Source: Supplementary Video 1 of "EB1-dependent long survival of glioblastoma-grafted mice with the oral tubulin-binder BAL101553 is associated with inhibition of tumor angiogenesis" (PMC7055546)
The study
The authors use GBM6, a human glioblastoma stem-like cell line, with normal EB1 (sh0, control shRNA) or with EB1 knocked down (shEB1). They study tumour growth in mice and, in culture, how these cells behave with endothelial cells, with or without the drug.

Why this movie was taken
It compares sh0 and shEB1 spheres placed on a capillary-like network already formed on Matrigel by HMEC-1 cells (human dermal microvascular endothelial line). GBM6 cells express GFP (green); HMEC-1 cells are unlabelled and seen in phase contrast. Four panels: top two sh0, bottom two shEB1. The difference between left and right columns is not stated; they may be replicate fields, but a drug/vehicle difference cannot be excluded. Merged phase-contrast and fluorescence, 4X objective, one image every 32 min for 48 h. No printed clock or scale bar.

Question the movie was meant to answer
How do GBM6 spheres behave on a preformed endothelial network over 48 h, and does this depend on EB1 level?

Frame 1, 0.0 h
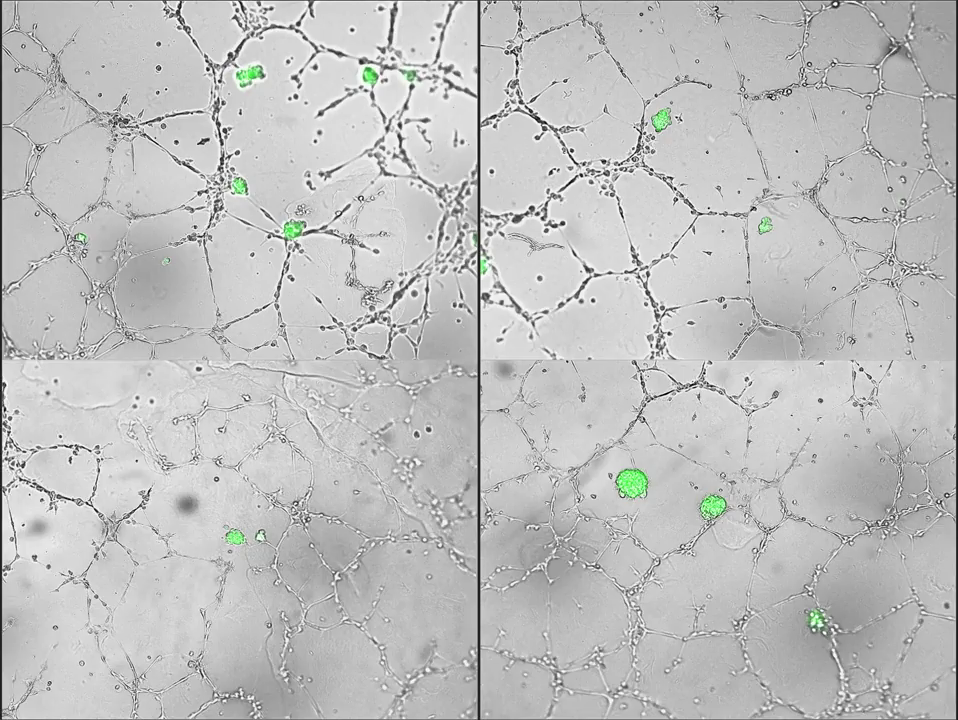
Two human cell populations share this culture. The unlabelled HMEC-1 endothelial cells have already pulled themselves into cords on Matrigel: in such assays, cells adhere to laminin-rich matrix, contract it and line up along tension lines, giving multicellular branches that meet at nodes around cell-poor gaps. Whether these cords have lumens cannot be judged here. The GFP-expressing GBM6 cells are stem-like glioblastoma cells, which cohere as spheres when they adhere to each other more than to a substrate. In the brain, glioblastoma cells often migrate along vessels and settle in perivascular niches. EB1 rides growing microtubule plus ends, and so can influence microtubule dynamics, polarity and migration; the test is whether losing it changes how spheres attach to, spread along or remodel the network.

At the start, the spheres are compact, with no GBM6 cells clearly streaming out. Some already touch the endothelium, such as the sh0 sphere seated on a node where several cords converge, while others lie in the gaps, including the largest shEB1 sphere. The network is mostly connected, though some branches end blindly. Sphere size and distance to the nearest cord differ between fields, and either could affect later behaviour independently of EB1.

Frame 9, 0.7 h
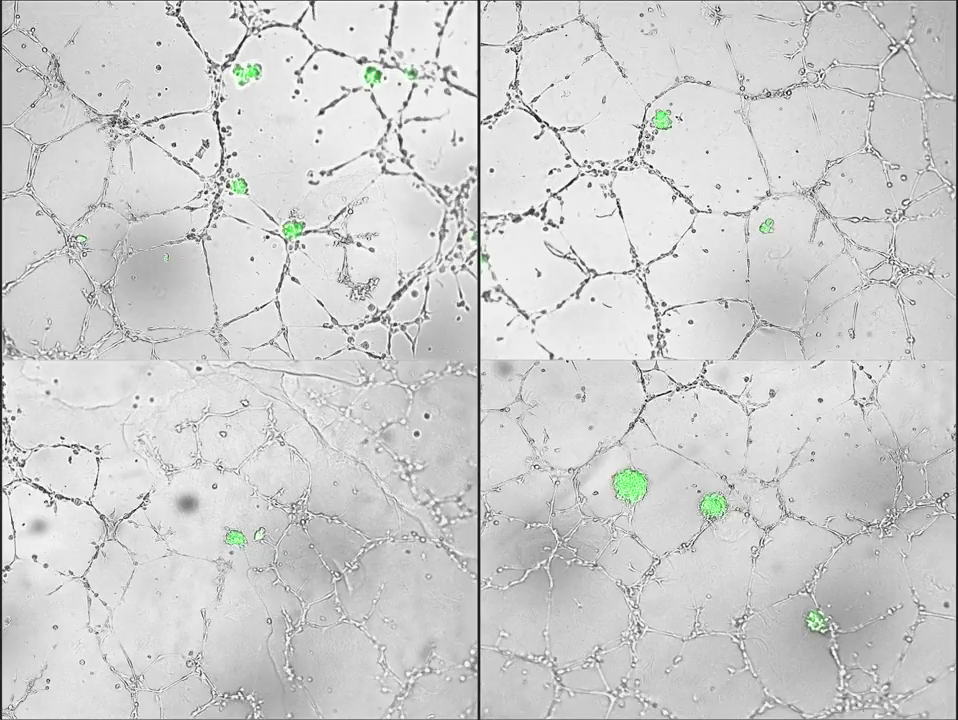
The GBM6 cells still stick mainly to one another, but their surfaces are starting to work. The two largest shEB1 spheres, smooth at the start, already carry a fine ragged rim, so their surface cells are probably extending the first protrusions. The small sh0 sphere in the gap of the second sh0 field, notched from the start, separates into clearer lobes, and the sphere near the cord above it has a more scalloped edge; regrouping of cells or tumbling of a loosely held sphere could look similar. No clear stream of GBM6 cells leaves any sphere, so there is no EB1 difference to read.

The endothelial network is still remodelling and reaches the tumour cells too. Below the largest shEB1 sphere, a branch that stopped short now touches its lower edge, so first contact there comes from the HMEC-1 side while the sphere stays in place. Beside the upper sh0 sphere in the second field, a blind branch reaches the neighbouring cord by a thin bridge, and a loose strand lies against a cord, pulled in or simply drifted. Most nodes and loops persist.

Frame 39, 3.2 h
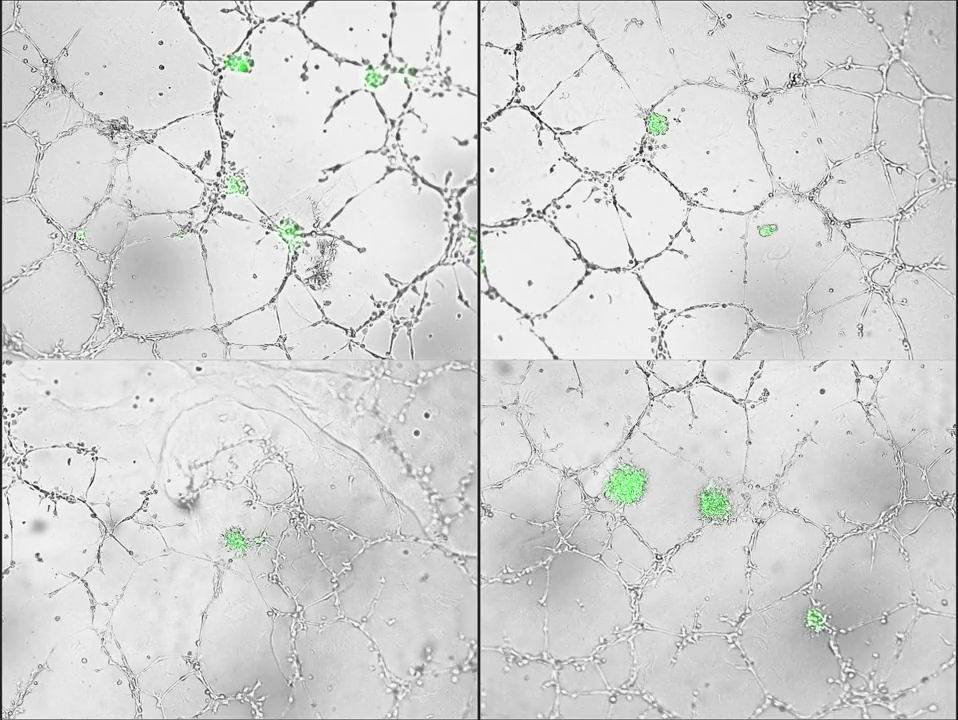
The GBM6 cells are moving from cohering with one another to gripping their surroundings. Under both EB1 conditions, spheres become ragged and spread: the sh0 sphere on the node loosens along its cord, the shEB1 sphere in the first field grows a spiky rim, and the two large shEB1 spheres and the sh0 node sphere all enlarge their GFP-positive area by about a third since 0.7 h. Surface cells are probably extending protrusions onto laminin through integrins, so EB1 knockdown does not block this first step. In the first shEB1 field, protrusions already meet a small, dimmer satellite clump beside the sphere. No GBM6 cell has clearly travelled away.

The uppermost sphere in the first sh0 field has closed the gap to the adjacent cord, and one in the second field sits nearer its own. Pulling by touching endothelial cells or gel movement could explain this as well as active migration.

The HMEC-1 cells are still contracting: the loose strand beside the sh0 node sphere bunches up toward the node, and in the first shEB1 field the mesh above the sphere deforms beside a curved fold, probably in the matrix. That local distortion makes this field a weaker EB1 comparison.

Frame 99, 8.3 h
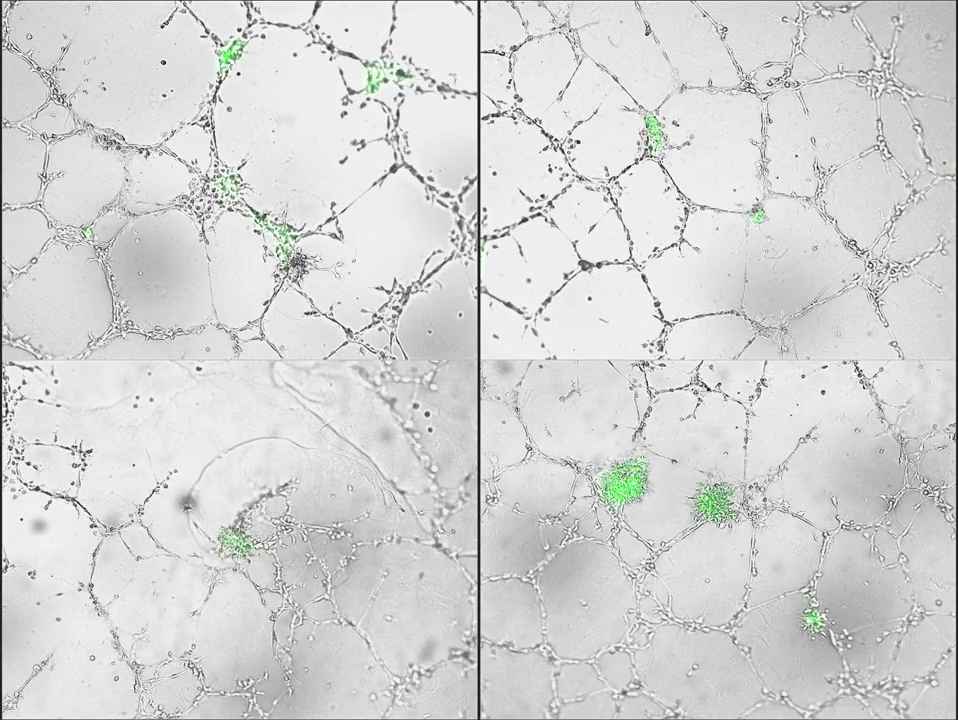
The control GBM6 cells are now trading sphere cohesion for contact with the endothelium. The sh0 node sphere stretches progressively along the cord toward its neighbour, whose GFP-positive cells loosen among clustered HMEC-1 cells. The sphere near the upper branch spreads into the adjoining cells, and the upper sphere in the second field elongates along its cord to about 2.6 times its width. The small gap sphere reaches a nearby junction late in the interval. Cords probably offer adhesive, tensed tracks, but endothelial traction could also draw out or tow a sphere.

The shEB1 cells grip too and elongate less, though not uniformly. The largest sphere broadens among the cords touching it, and its neighbour keeps a radial, spiky rim. The small one on a cord holds a compact core, yet a few GFP-positive cells now bud from it along that cord, so cells with less EB1 can enter a track. The sphere in the other field lengthens by joining its satellite clump, which is fusion rather than alignment. These are few spheres, so any loss of polarity is only suggested.

HMEC-1 contraction continues: the loose strand balls up against the sh0 node, and the shEB1 mesh collapses into a thick cord against its sphere.

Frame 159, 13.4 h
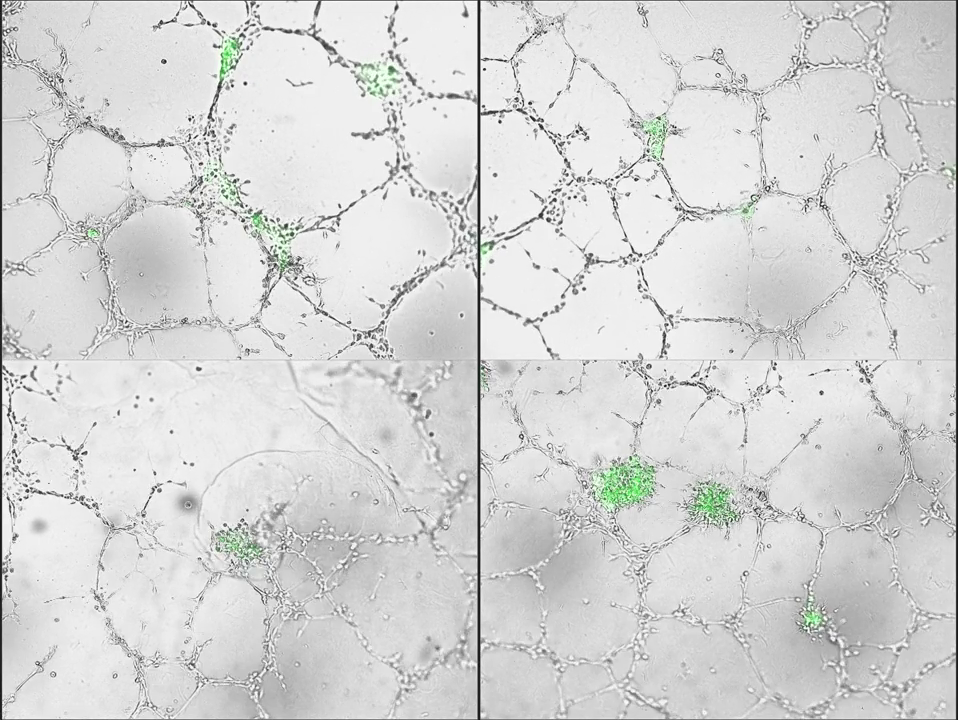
The control GBM6 cells are now becoming part of the cords. In the first sh0 field, the sphere beside the node sphere draws out along their shared cord as the HMEC-1 cells around it condense, so the two groups form a nearly continuous GFP-positive streak. The uppermost sphere also lengthens along its cord. In the second field, the small gap sphere is pulled into its junction and lengthens a little along the cord. Cell crawling and endothelial tension probably act together. Elongation isn't universal: the sphere near the upper branch gathers into a rounder, looser cluster, perhaps because its cords rearranged.

The shEB1 cells mostly still spread as spheres. The largest gains about 30% in GFP-positive area without sending out a stream, and its neighbour changes little. The small one on a cord keeps a spiky core, but its GFP-positive bud becomes a short column of cells along the cord. EB1 loss thus seems to spare adhesion and some entry into cords while whole-sphere alignment lags, though sphere size remains a confounder. In the other shEB1 field, the sphere has absorbed its satellite into one oblong cluster, and the thick endothelial cord shortens toward it, so traction there continues.

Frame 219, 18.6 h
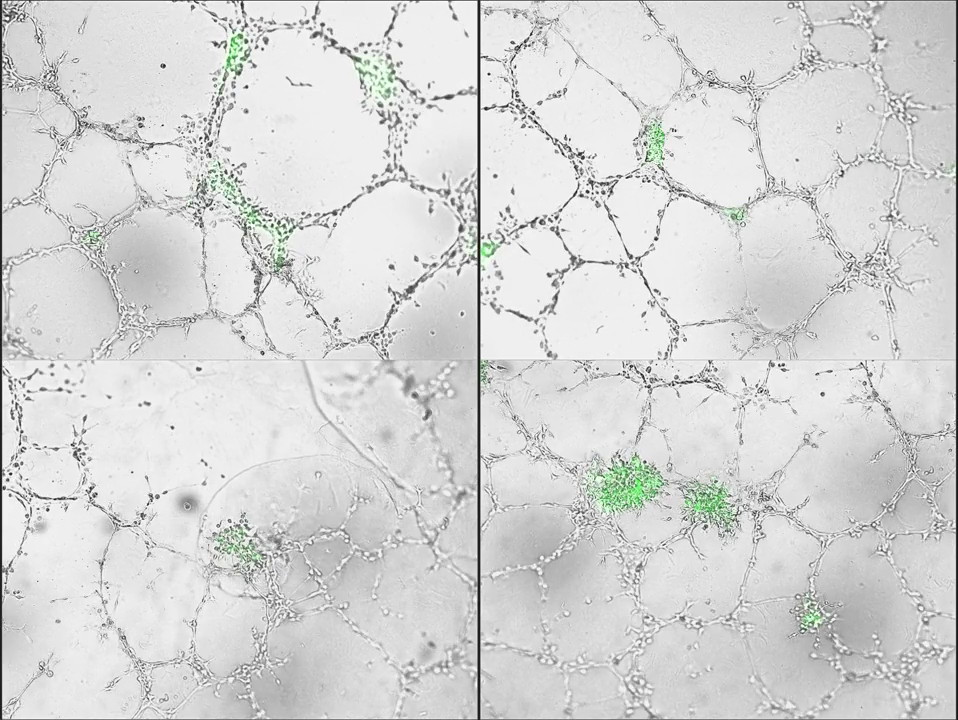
The control GBM6 cells are consolidating their hold on the cords. In the first sh0 field, the two groups near the node now form one continuous GFP-positive streak, and the sphere near the upper branch, rounded at 13.4 h, lengthens again along its cord. That rounding was thus a pause, not a failure to align. In the second field, the upper sphere narrows into a strip, while the small one shifts together with its junction, suggesting that endothelial tension carries it. HMEC-1 cells keep pruning there: a small upper loop closes into a cord.

The shEB1 cells loosen with less overall alignment. Around the large spheres, spindly cells fan outward in many directions, though the smaller of the two also stretches to about 1.5 times its width. The small sphere on a cord opens into a star while a few GFP-positive cells stay along the cord. Protrusion therefore seems intact, with direction only weakly shared, perhaps because EB1 helps stabilise microtubules toward one leading edge. Some fringe cells lack clear GFP, so they could be recruited endothelial cells or dim GBM6 cells. In the other shEB1 field, most of the thick endothelial cord has been drawn in beside its sphere.

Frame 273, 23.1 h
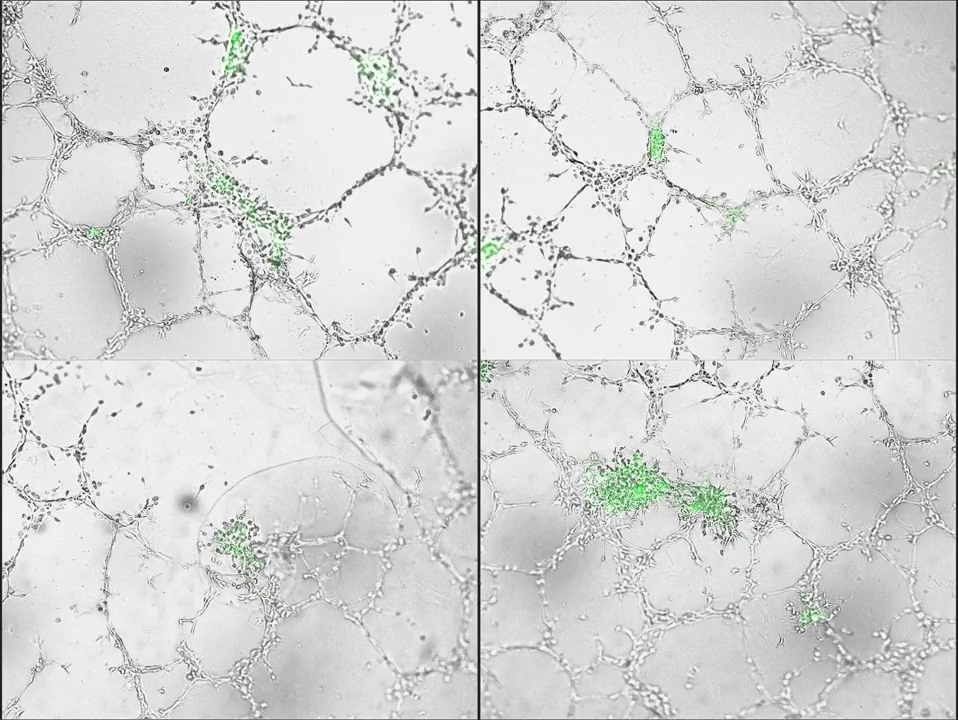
The shEB1 cells now show clearer directed movement. The largest sphere tapers toward its neighbour until a continuous GFP-positive bridge joins them at about 22 h. In the other shEB1 field, the oblong cluster extends a little further toward the cord below, from the end that took in the satellite clump. Adhesion to a neighbouring sphere or cord may orient cells locally even with reduced EB1, although endothelial traction could also draw these bridges out. The radial fringe persists, and the small sphere on a cord remains an irregular cluster with a separate GFP-positive patch along the cord rather than a streak.

The control cells mostly keep their alignment: the long streak holds, and the upper sphere in the second sh0 field stays a narrow strip, though slightly shorter. The small sphere there splays at its junction as the thin endothelial branch below it is lost, perhaps because that tension is released. Nearby, an HMEC-1 loop shrinks, so the network is still coarsening. The EB1 difference looks more like degree of elongation than ability to align.

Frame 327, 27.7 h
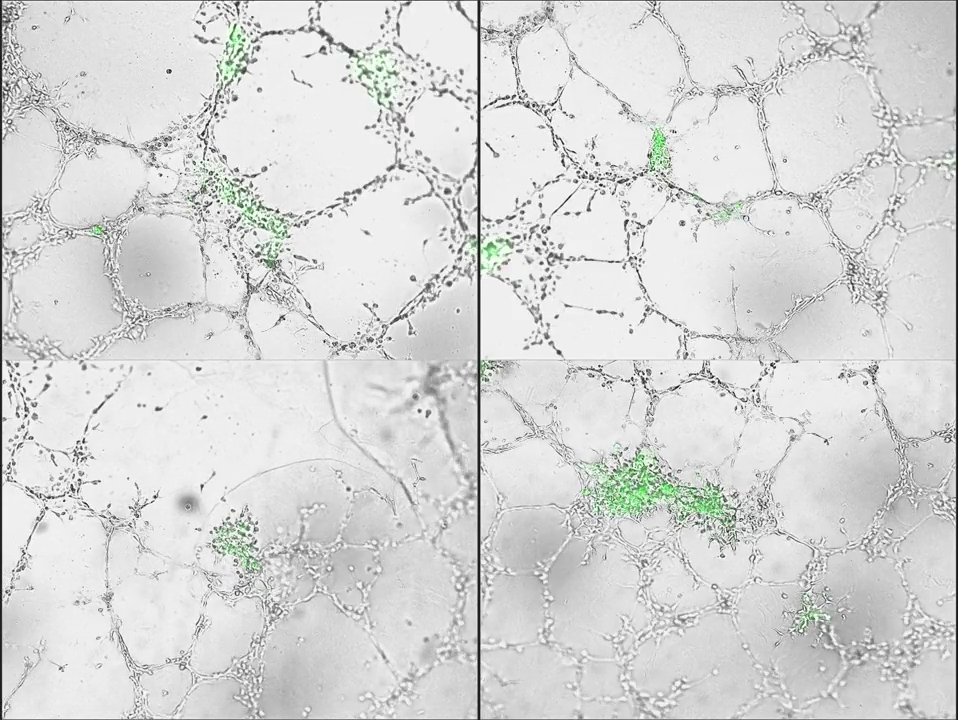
The two large shEB1 spheres are consolidating their link: the GFP-positive bridge more than doubles in width from its start at about 22 h until they form one lobed mass. Homotypic adhesion and contraction could drive this without much polarised crawling, so it shows cohesion more than alignment. In the other shEB1 field, the cluster tapers a little further toward the cord below. The small shEB1 sphere on its cord stays star-shaped with spindly cells at its edge.

The control cells mostly hold position along their cords. In the second sh0 field, the small group that had splayed at its junction flattens back along the cord, so that splaying was temporary. Its cord is probably taut again, though the cells may also be crawling to realign.

The HMEC-1 cells coarsen the network in one place and let go in another. The small loop beside the long sh0 streak narrows. Around the GFP-positive group at the edge of the second sh0 field, cords dissolve into scattered single cells while the tumour group pushes in and its visible area rises by about two thirds. Weakened endothelial adhesion may let it spread, or the tumour cells may loosen the cords. Below the upper-branch sphere, cells also loosen along their cord.

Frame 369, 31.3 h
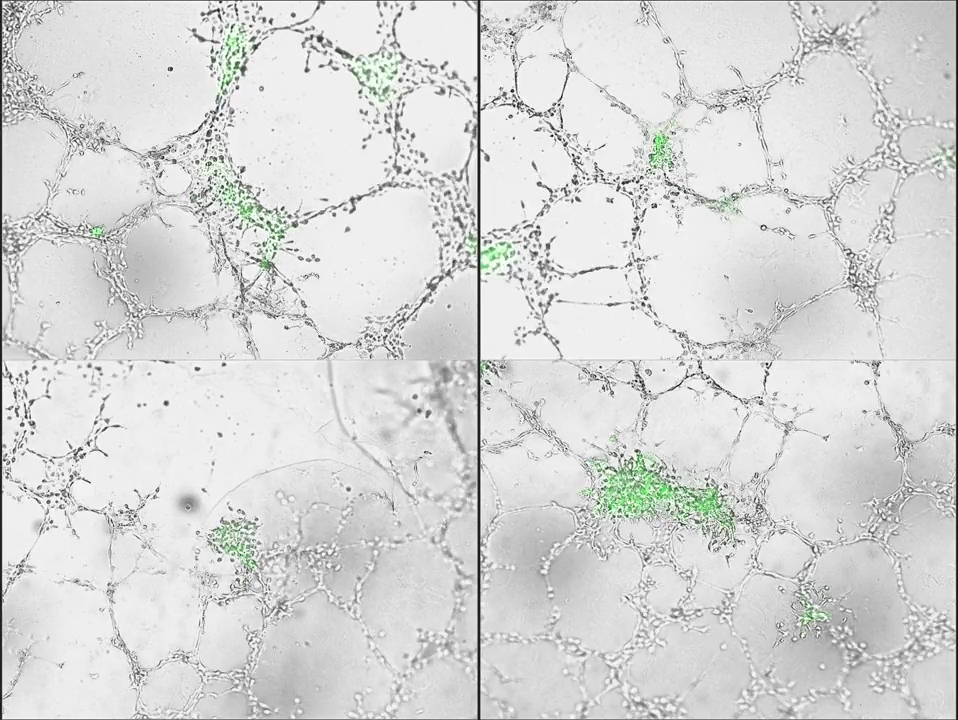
The HMEC-1 cells are still building connections as well as pruning them, so my emphasis on coarsening was one-sided. In the second sh0 field, a short strand spanning only part of a gap lengthens from about 28.5 h and becomes a thin bridge between facing cords by about 30 to 31 h, while the fine diagonal links above it fold into neighbouring cords. Endothelial cells probably elongate along tensed matrix, and unsupported links retract or merge.

The control GBM6 cells respond locally. In that field, the upper strip shortens and frays at its base as the cells around it spread, suggesting weaker cohesion or changing cord tension. The long streak in the first field holds, although the small loop beside it rounds up, so its alignment outlasts nearby remodelling.

The shEB1 cells mostly consolidate. The joined mass keeps its thick neck and ragged rim, and the small sphere stays star-shaped. The remaining sphere gains little ground along its cord, so its earlier directed spread is limited, whether by EB1 loss or local geometry.

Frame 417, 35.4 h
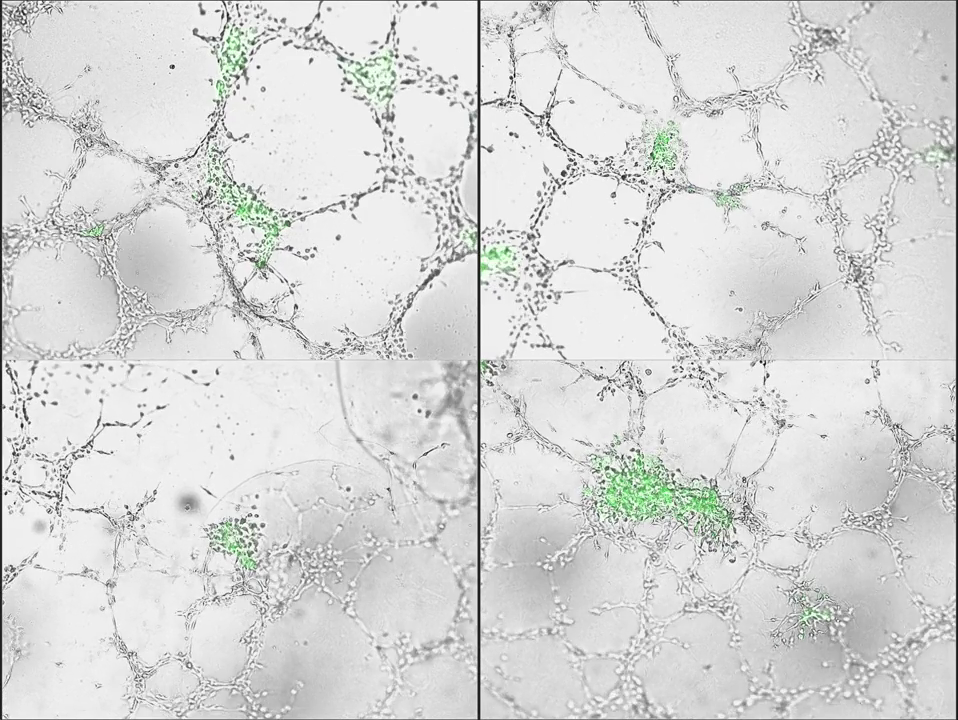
The HMEC-1 cells are losing thin connections faster than they stabilise them. In the second sh0 field, the fine bridge that formed at about 30 to 31 h breaks near 35 h, so it was transient, and the older bridge above it thins to a strand. Cells probably withdraw into thicker cords as adhesion or matrix support fails. In the first sh0 field, the small loop beside the long streak fills in and closes by about 33.5 to 34 h, probably by contraction of its rim, and loose strands below gather into a cord.

The control GBM6 cells respond according to local support. The long streak persists through the loop's closure, but the upper group in the second field becomes a broader cluster with a fringe of spread cells. Alignment may therefore need sustained cord tension or contact.

The shEB1 cells remain clustered. The joined mass barely advances, while the small sphere's spindly fringe widens as the nearby endothelial cords rearrange. Protrusion continues without a streak, although fringe identity remains uncertain and the sh0 broadening narrows the EB1 contrast.

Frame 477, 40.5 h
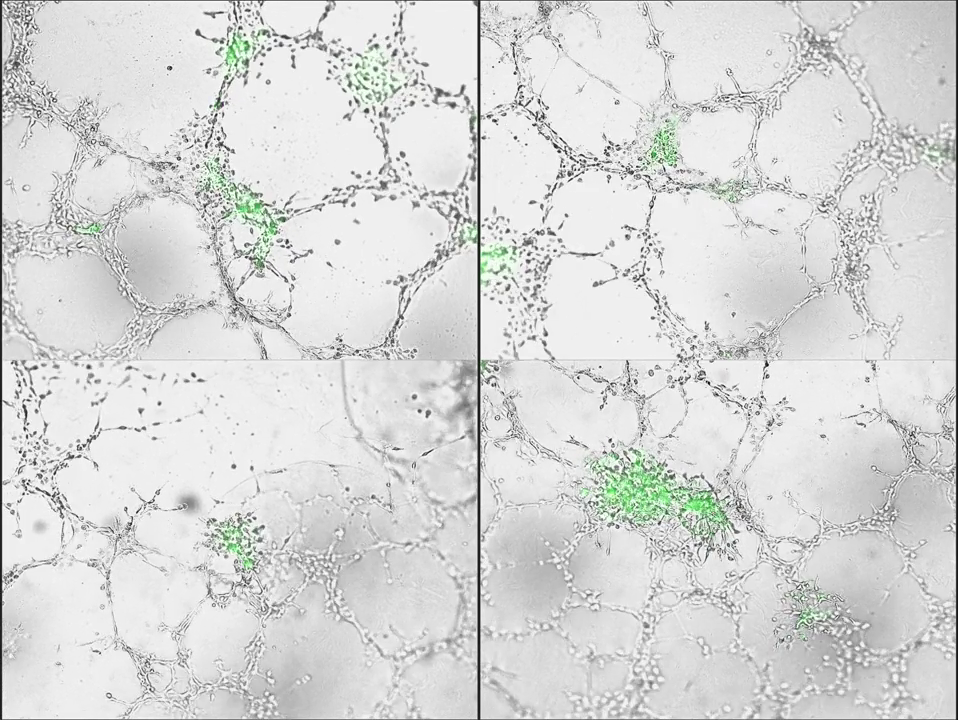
The HMEC-1 network is failing at some of its established cords. In the second sh0 field, the cord running inward from the GFP-positive group at the field's edge thins and has parted by about 40.5 h, while the cord above that group loosens into scattered cells. The retracting ends probably reflect weakened adhesion or matrix support after prolonged contraction; cell death cannot be judged here.

The control GBM6 cells diverge with their local support. The long streak holds, and the small group in the second field spreads further along its surviving cord. The upper-branch sphere instead opens into a broad, sparse cluster as its cord loosens, and the uppermost group shortens. This supports the idea that alignment depends on an intact, tensed cord.

The shEB1 cells remain clustered but not static. The joined mass keeps the width of its neck, so the link made at about 22 h is stable. The small sphere opens further, with faintly GFP-positive cells now lying clear of its core on more than one side, so some cells do leave without forming a streak. The remaining one stays a ragged cluster.

